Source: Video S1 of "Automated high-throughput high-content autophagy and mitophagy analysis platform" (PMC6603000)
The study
The authors build human induced pluripotent stem (iPS) cell lines that stably carry a pH-sensitive Rosella reporter in the AAVS1 locus, and develop automated image analysis to classify and count autophagy and mitophagy structures.

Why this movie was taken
It is part of the basic description of the Rosella-LC3 line, a healthy-control iPS line in monolayer culture; no drug treatment is stated. LC3 is fused to pHluorin (green, quenched in acidic surroundings) and DsRed (red, stays fluorescent in acid). In the overlay, yellow or orange means both signals and red alone means an acidic compartment. Live spinning-disk imaging of a single confocal plane for 1 h 15 min; played at 25 fps. The printed clock gives separate times for the red (labelled mRFP1.2) and green (labelled EGFP) channels, without a unit. According to the legend, arrows mark examples of phagophores and autophagic vacuoles, and squares mark the areas enlarged in Videos S2 and S3. Scale bar 20 µm.

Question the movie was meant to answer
How do LC3-labelled structures behave over time in living iPS cells, in position, number, contacts and colour?

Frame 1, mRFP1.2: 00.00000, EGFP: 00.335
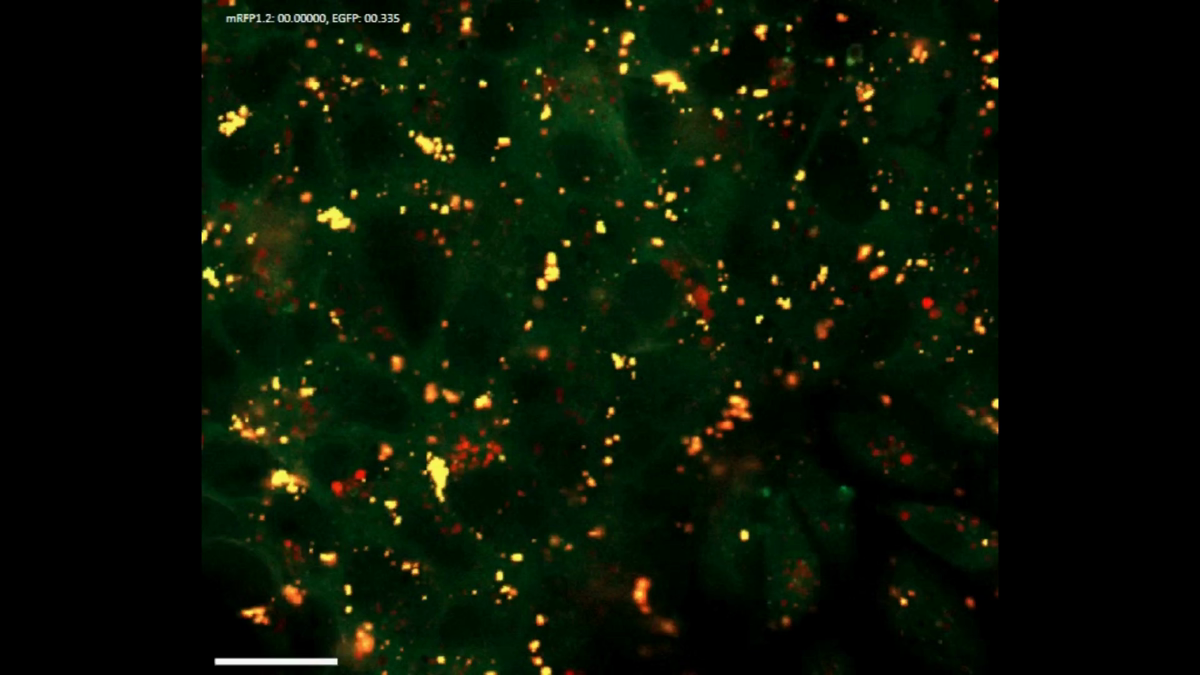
These iPS cells carry LC3 fused to the Rosella pair, so each LC3 structure reports its own pH. LC3 normally waits in the cytosol, then is joined to lipid on the growing phagophore, which wraps cargo and closes into an autophagosome. Lysosomal fusion acidifies the compartment, quenching pHluorin while DsRed persists in the autolysosome. The movie asks how these structures move, meet and change pH when no drug is pushing the pathway.

At the start, the cells already hold every stage the probe can distinguish, suggesting ongoing basal autophagy. Diffuse pHluorin fills the cytoplasm and outlines darker, probably nuclear, areas, marking the unrecruited LC3 pool. One cell instead shows irregular dark bars across LC3-filled cytoplasm and no rounded nucleus, as expected if condensed chromosomes exclude LC3; it is probably in mitosis. Most puncta carry both signals and so are not fully acidified: they run from submicron dots to irregular clusters several micrometres long. Those with relatively weaker pHluorin are probably partly acidified, or are mixed groups. DsRed-only vesicles gather in tight groups, one directly beside a large dual-signal cluster, as expected of autolysosomes near a cell centre. Spindle-shaped cells at the gap in the monolayer hold fewer dual-signal puncta.

One frame cannot show flux, and some of the brightest dual-signal clusters could be aggregated reporter rather than autophagosomes; their movement and pH changes will help decide.

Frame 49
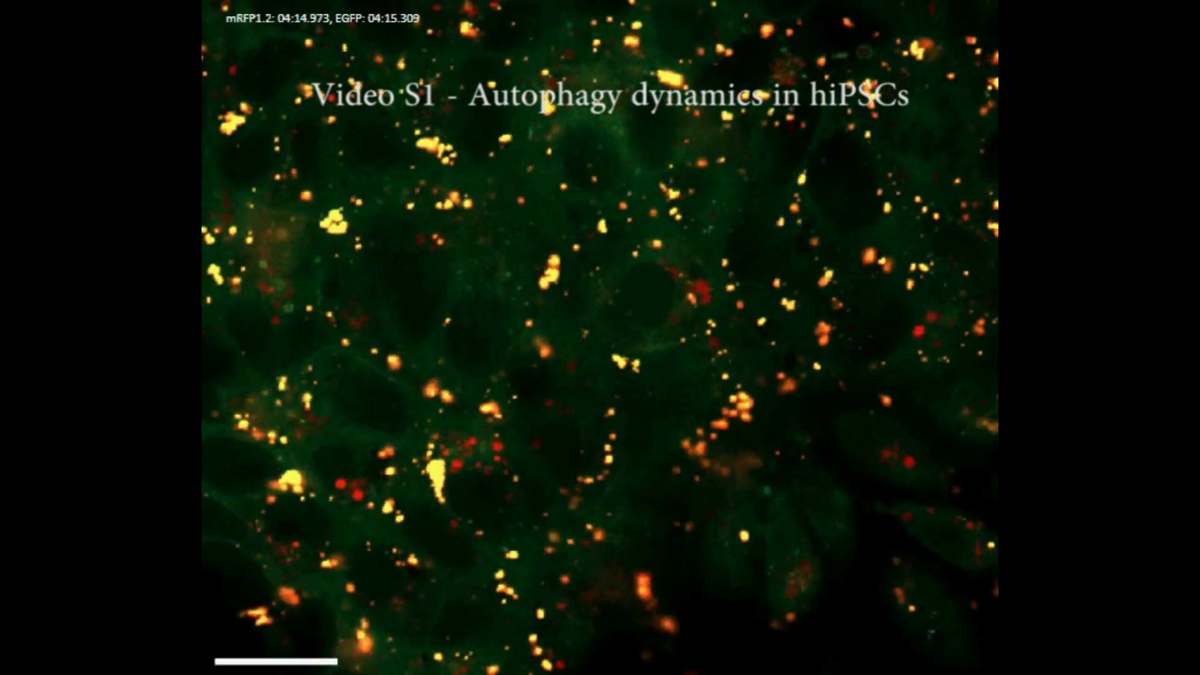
Over about four minutes, reading the clock as minutes and seconds, the cells reposition their LC3 compartments far more than they change the compartments' pH. The large dual-signal clusters hold their places and shift only locally: one near the gap in the monolayer loosens into distinguishable puncta. That suggests groups of tethered bodies rather than one solid mass, although aggregated reporter remains possible for the brightest.

Acidic compartments are more mobile. An isolated DsRed-only vesicle travels roughly 5 µm past a dimmer neighbour, mostly between 45 s and 2.5 min, then wanders. This burst-and-pause motion probably reflects intermittent motor transport along microtubules. The DsRed-only group beside the large cluster thins and spreads, through dispersal or vesicles leaving the single confocal plane.

No trackable dual-signal body clearly becomes DsRed-only, and passing contacts leave the vesicles' signals distinct, so neither acidification nor fusion can be claimed yet.

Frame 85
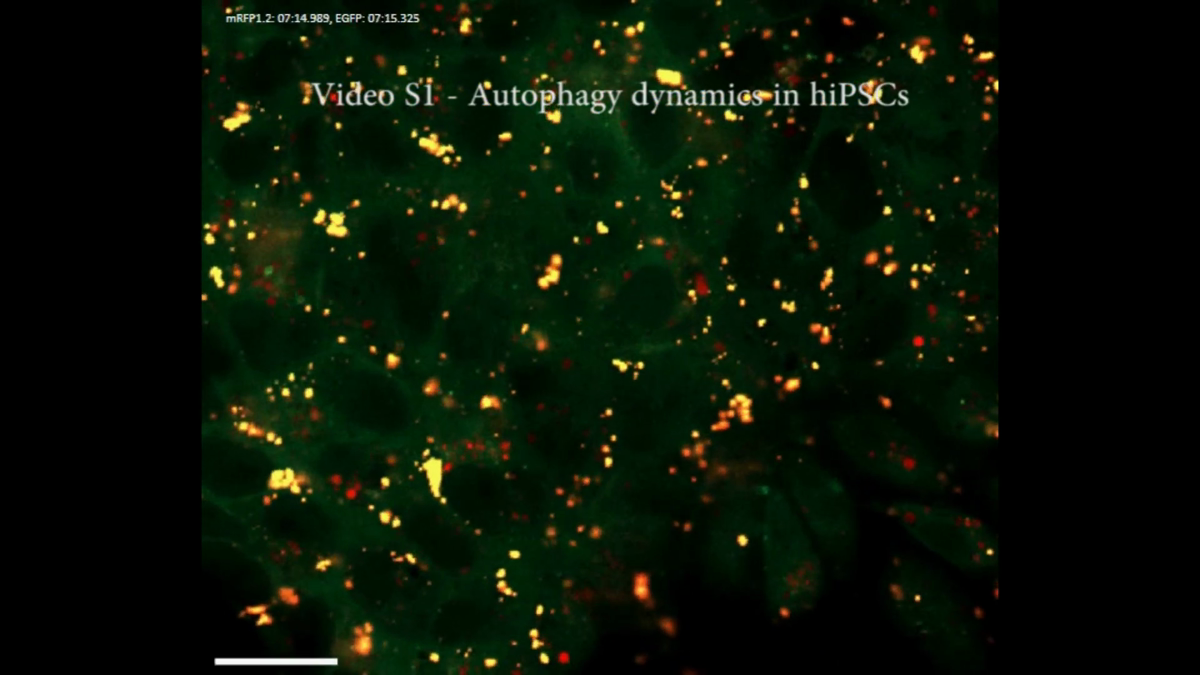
Over these three minutes the cells mainly shuffle existing LC3 bodies, and basal autophagy shows no overall shift toward acid. A compact dual-signal cluster stays together until about 6.5 min, then parts at one edge, with puncta spreading about 2 µm. The large cluster beside the DsRed-only pair also opens into distinct puncta. This strengthens the case for loosely tethered bodies, although the brightest wedge-shaped cluster barely changes and could still be aggregated reporter.

A third, bright DsRed-only vesicle joins that pair by 5 min and is gone by 6.5 min. No dual-signal body there dims to give rise to it, so an acidic vesicle probably moved through the confocal plane.

In a cell at the monolayer's far side from the gap, faint rings less than 2 µm across carry mostly pHluorin and persist throughout. They could be LC3-coated autophagosomes or LC3-decorated endosomes. Their dark lumens alone do not reveal acidity. Completed fusion or acidification remains undemonstrated.

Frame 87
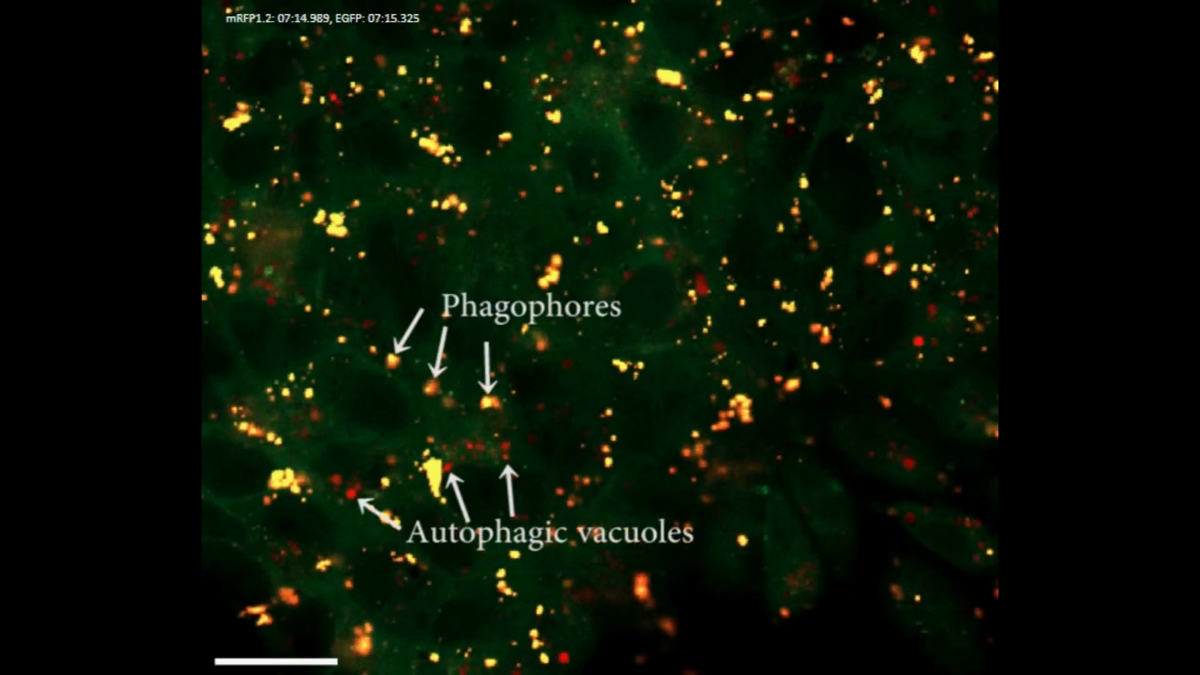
No biological time passes here: the clock is stopped and every LC3 body keeps its place and signal, so the pause shows no new movement, contact or pH change. The authors' arrows instead sort the bodies by stage. They call three dual-signal bodies, roughly 2-3 µm across, phagophores. They call DsRed-only vesicles autophagic vacuoles, including one against the bright wedge-shaped cluster and others near a dark, probably nuclear area.

The second group fits acidic autolysosomes, where DsRed outlasts quenched pHluorin. The first is less certain: an open phagophore and a closed, unacidified autophagosome can both carry both signals, and no open membrane cup is resolved. One marked phagophore has relatively weak pHluorin, so it may be partly acidified or a mixed group, since an open phagophore should sit at cytosolic pH. The neighbouring stages suggest a maturation sequence, but no body has been seen to cross between them.

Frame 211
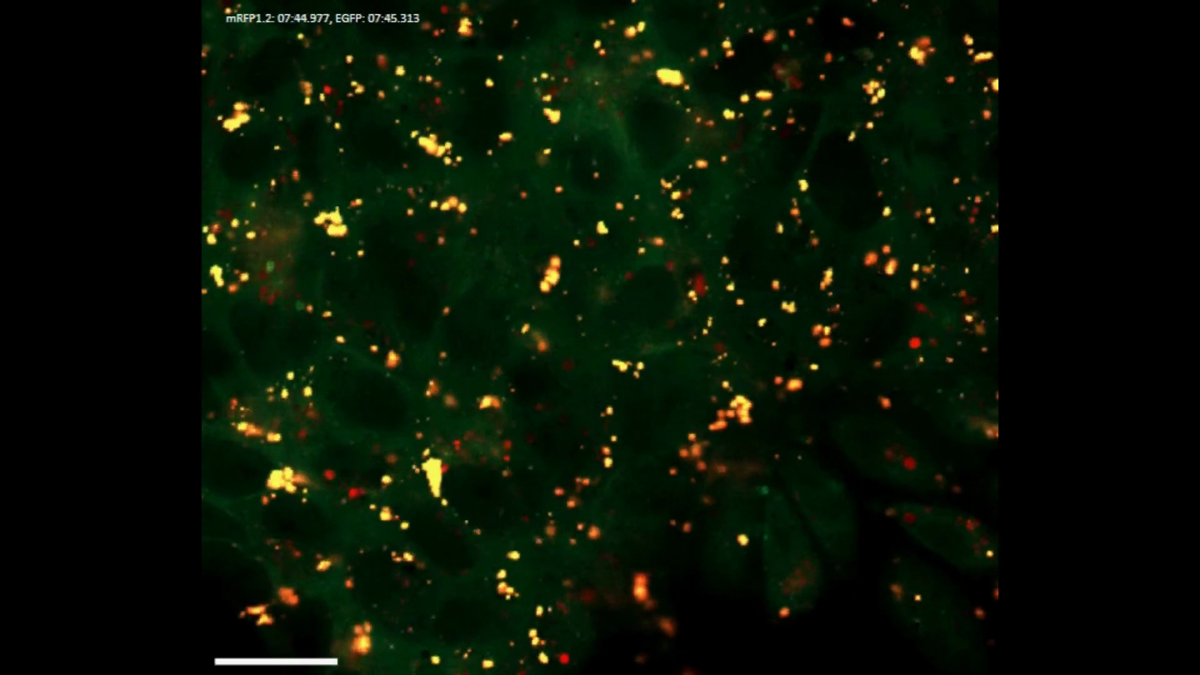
Over the next 30 seconds, the acidic compartments keep moving while the bodies the authors call phagophores stay almost where they were, and neither class switches its pH signal. The two DsRed-only vesicles beside the large cluster move apart, from roughly 3.5 to 5 µm, which fits separate organelles on their own transport tracks better than a fused pair. The vacuole against the wedge-shaped cluster stays beside it with its signal distinct, so contact has not led to visible mixing.

The marked phagophore with weaker pHluorin changes from a rounded body to a narrower, irregular one, but does not become DsRed-only. This slightly favours a mixed group rearranging over one vesicle acidifying, though part of it may have left the confocal plane. Its neighbour keeps a curved, cap-like outline, which could be a cup or simply touching puncta.

Puncta visible where the labels had been cannot be counted as newly formed.

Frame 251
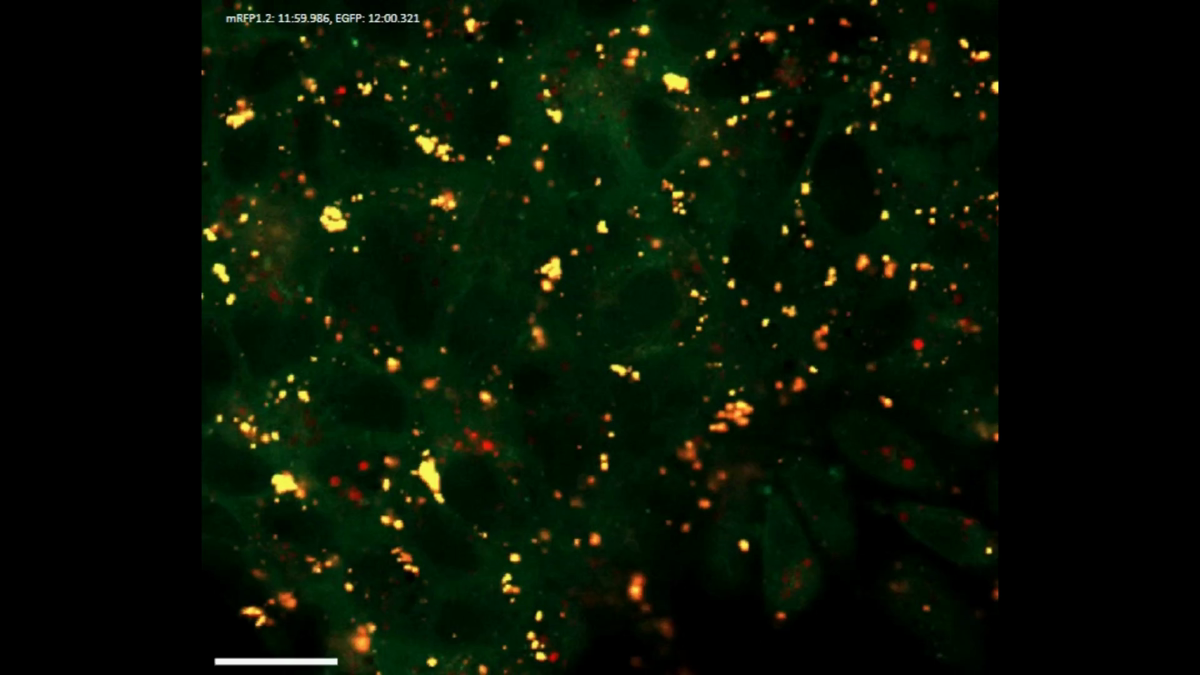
These cells go on rearranging their LC3 compartments over four minutes, with still no trackable switch from dual signal to DsRed-only. One irregular dual-signal cluster, about 4 µm across, curls into an open C by about 9 min, then tightens into a nearly closed, lobed ring. It resembles a closing phagophore, but mammalian autophagosomes are usually smaller (0.5-1.5 µm), so puncta regrouping, perhaps around shared cargo, seems likelier. It also argues against a rigid aggregate there.

A third DsRed-only vesicle again joins the pair beside the large cluster by about 9 min. All three stay distinct, about 4-8 µm apart, with no visible fusion. An isolated DsRed-only vesicle fades, then is bright again at almost the same place, which fits passage through the confocal plane better than degradation. DsRed-only vesicles beside the wedge-shaped cluster become brighter and more tightly grouped against one side of a nucleus. Nearby dual-signal bodies do not fade to match, so gathering or refocusing is likelier than new acidification.

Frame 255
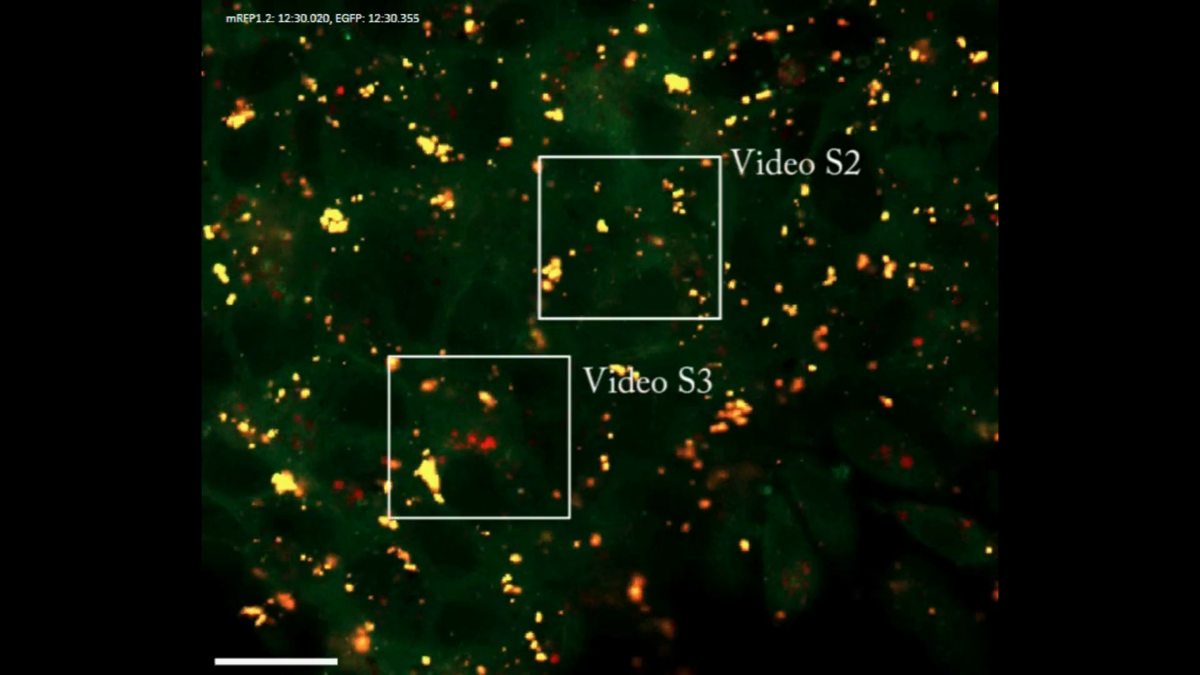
Over these 30 seconds the cells again move their acidic vesicles without clearly making new ones. The third DsRed-only vesicle beside the large cluster disappears, leaving the other two separate and about 3.5 µm apart. The isolated DsRed-only vesicle dims almost in place. No neighbour brightens as if it had merged with either, so movement through the single confocal plane remains likelier than fusion or degradation.

The authors' squares pick out two useful settings. The S2 area holds mainly dual-signal puncta around a dark, probably nuclear region. There, one such body dims and lengthens beside a faint DsRed-only vesicle already next to it. This could be early contact before fusion, but their signals stay distinct. In the S3 area, a DsRed-only group lies several micrometres from the wedge-shaped cluster, and neither loses its identity.

Nearer the gap, a curved body about 4 µm long shows a more open C, which fits touching bodies shifting better than a phagophore closing.

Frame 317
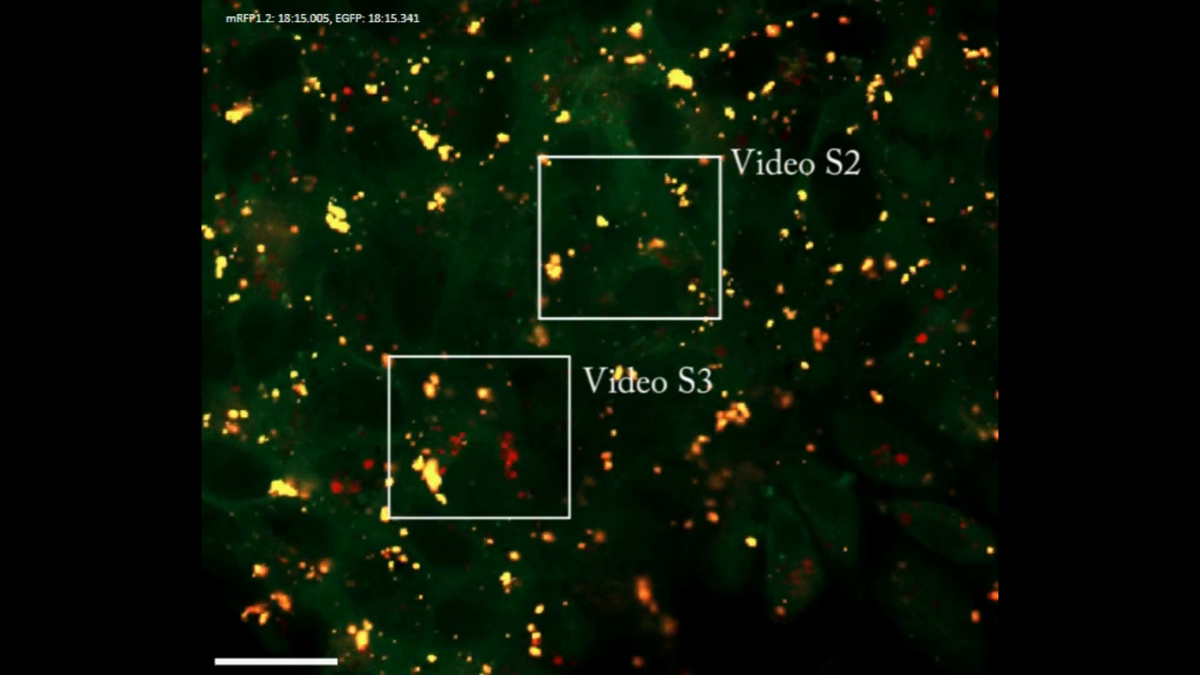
One cell now enters mitosis and splits its group of acidic vesicles as it does so. In the S3 area, the dark nucleus beside the wedge-shaped cluster fills with diffuse LC3 from about 15 min: its pHluorin rises from roughly half to about two-thirds of the cytoplasm's by 18 min, while the next nucleus stays dark. Its envelope is therefore probably breaking down, rather than the focus shifting. Over the same minutes the DsRed-only row lying on this nucleus bends into an arc by about 14 min and opens between 15 and 17 min. One subgroup settles near the wedge. The other follows the far nuclear edge, ending roughly 9 µm away as a string about 7 µm long.

Separating centrosomes probably carry the vesicles apart, although no pole is labelled; in other cells RAB5 vesicles cluster at spindle poles as mitosis begins (PMC6163544). The split is an inheritance step, not a change of pH class, and proximity to the wedge still shows no fusion.

The wedge itself develops lobes by about 17 min, weakening the earlier idea of a rigid aggregate. In S2, the body that had dimmed soon regains both signals, so focus or rearrangement explains that dimming better than the early fusion I suggested.

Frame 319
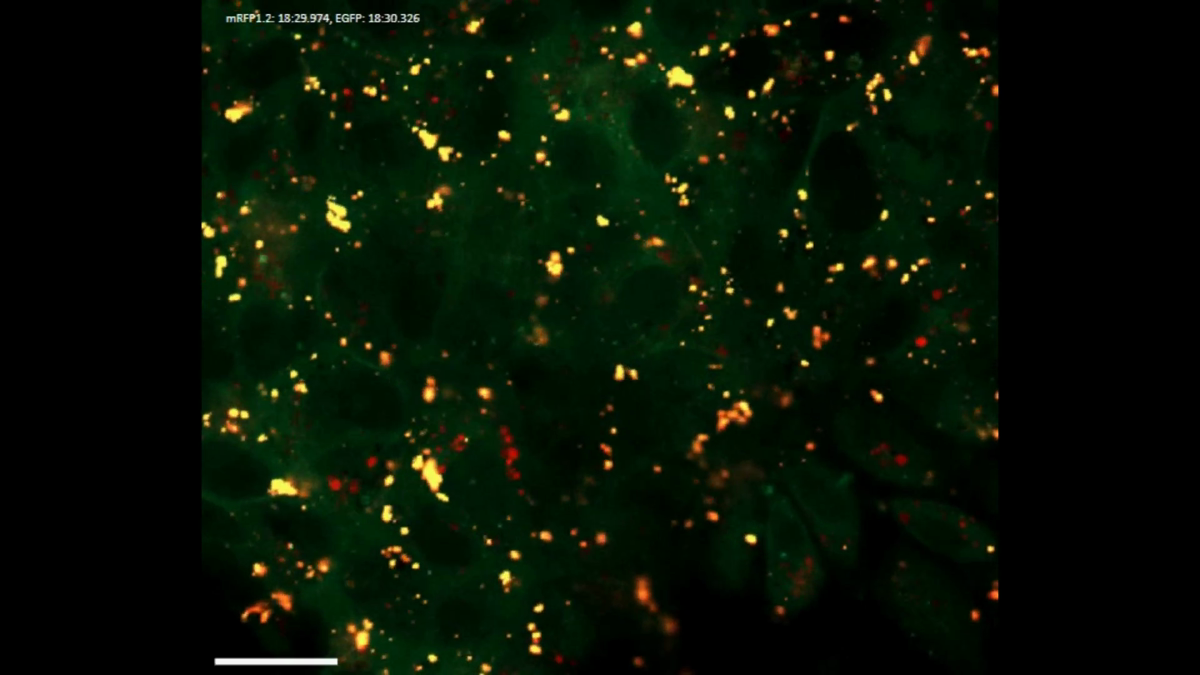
Over these 15 seconds the cells show only small local movements, and no traceable LC3 body changes its pH class. In the S3 area, the DsRed-only string still lies along one edge of the nucleus that is filling with LC3, its members shifting by about 1 µm or less, and the other acidic subgroup stays beside the wedge-shaped cluster. Their separation has therefore nearly paused, while diffuse LC3 inside that nucleus remains higher than in its dark neighbour, as expected if the envelope has become leaky.

Between the S3 area and the large cluster near the gap, two closely apposed dual-signal bodies move apart, from roughly 1.5 to 2.5 µm. The one with weaker pHluorin keeps that weaker signal, so this looks like a reversible contact, not fusion, although overlap in a single plane could also mimic contact. In S2, the dual-signal body and the faint DsRed-only vesicle beside it remain distinct.

The diffuse LC3 pool outside this cell does not visibly change.

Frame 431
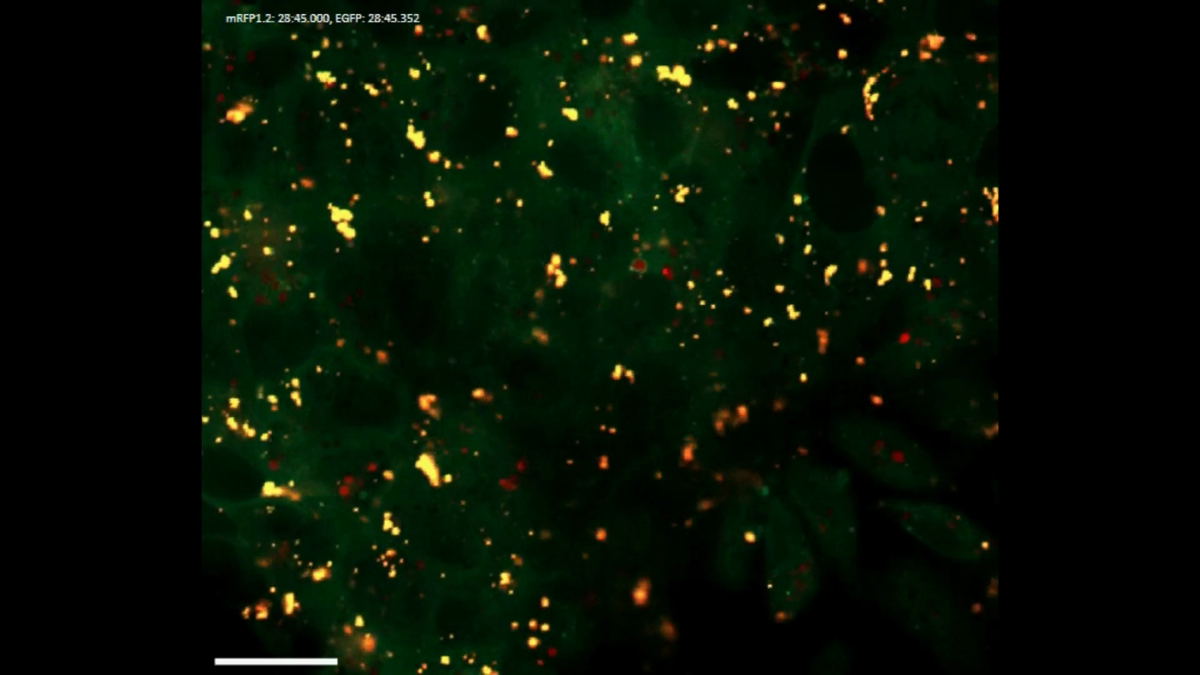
Over these ten minutes one cell starts anaphase, another finishes breaking down its nucleus, and a two-pH LC3 body appears. In the first cell a dark chromosome plate, excluding LC3, stays whole until about 27 min, then splits into two bands that are about 8 µm apart by 28.4 min. A beaded dual-signal arc and a faint DsRed-only group stay at its edge, outside the spindle region. In the S3 cell, pHluorin in the former nucleus almost reaches the cytoplasmic level by about 25 min and dark bars like condensed chromosomes appear there. Its acidic string gathers, then thins, still on one side of the chromosomes.

From about 19 min a vacuole with a pHluorin rim, about 3.5 µm across, appears beside a probable nucleus; it dims at times and is still there at 28 min. In the companion close-up the authors call it an autophagosome, although LC3 on another large vacuole, or cytoplasm outlining it, is possible. At about 26.75 min a roughly 2 µm ring with a DsRed-rich centre appears about 12 µm away, touching a DsRed-only vesicle; by 28 min the two are about 4.5 µm apart, still distinct. The authors call the ring an early autolysosome: LC3 facing neutral cytosol may surround acidified LC3 inside. It coexists with the dark vacuole, so one did not simply become the other.

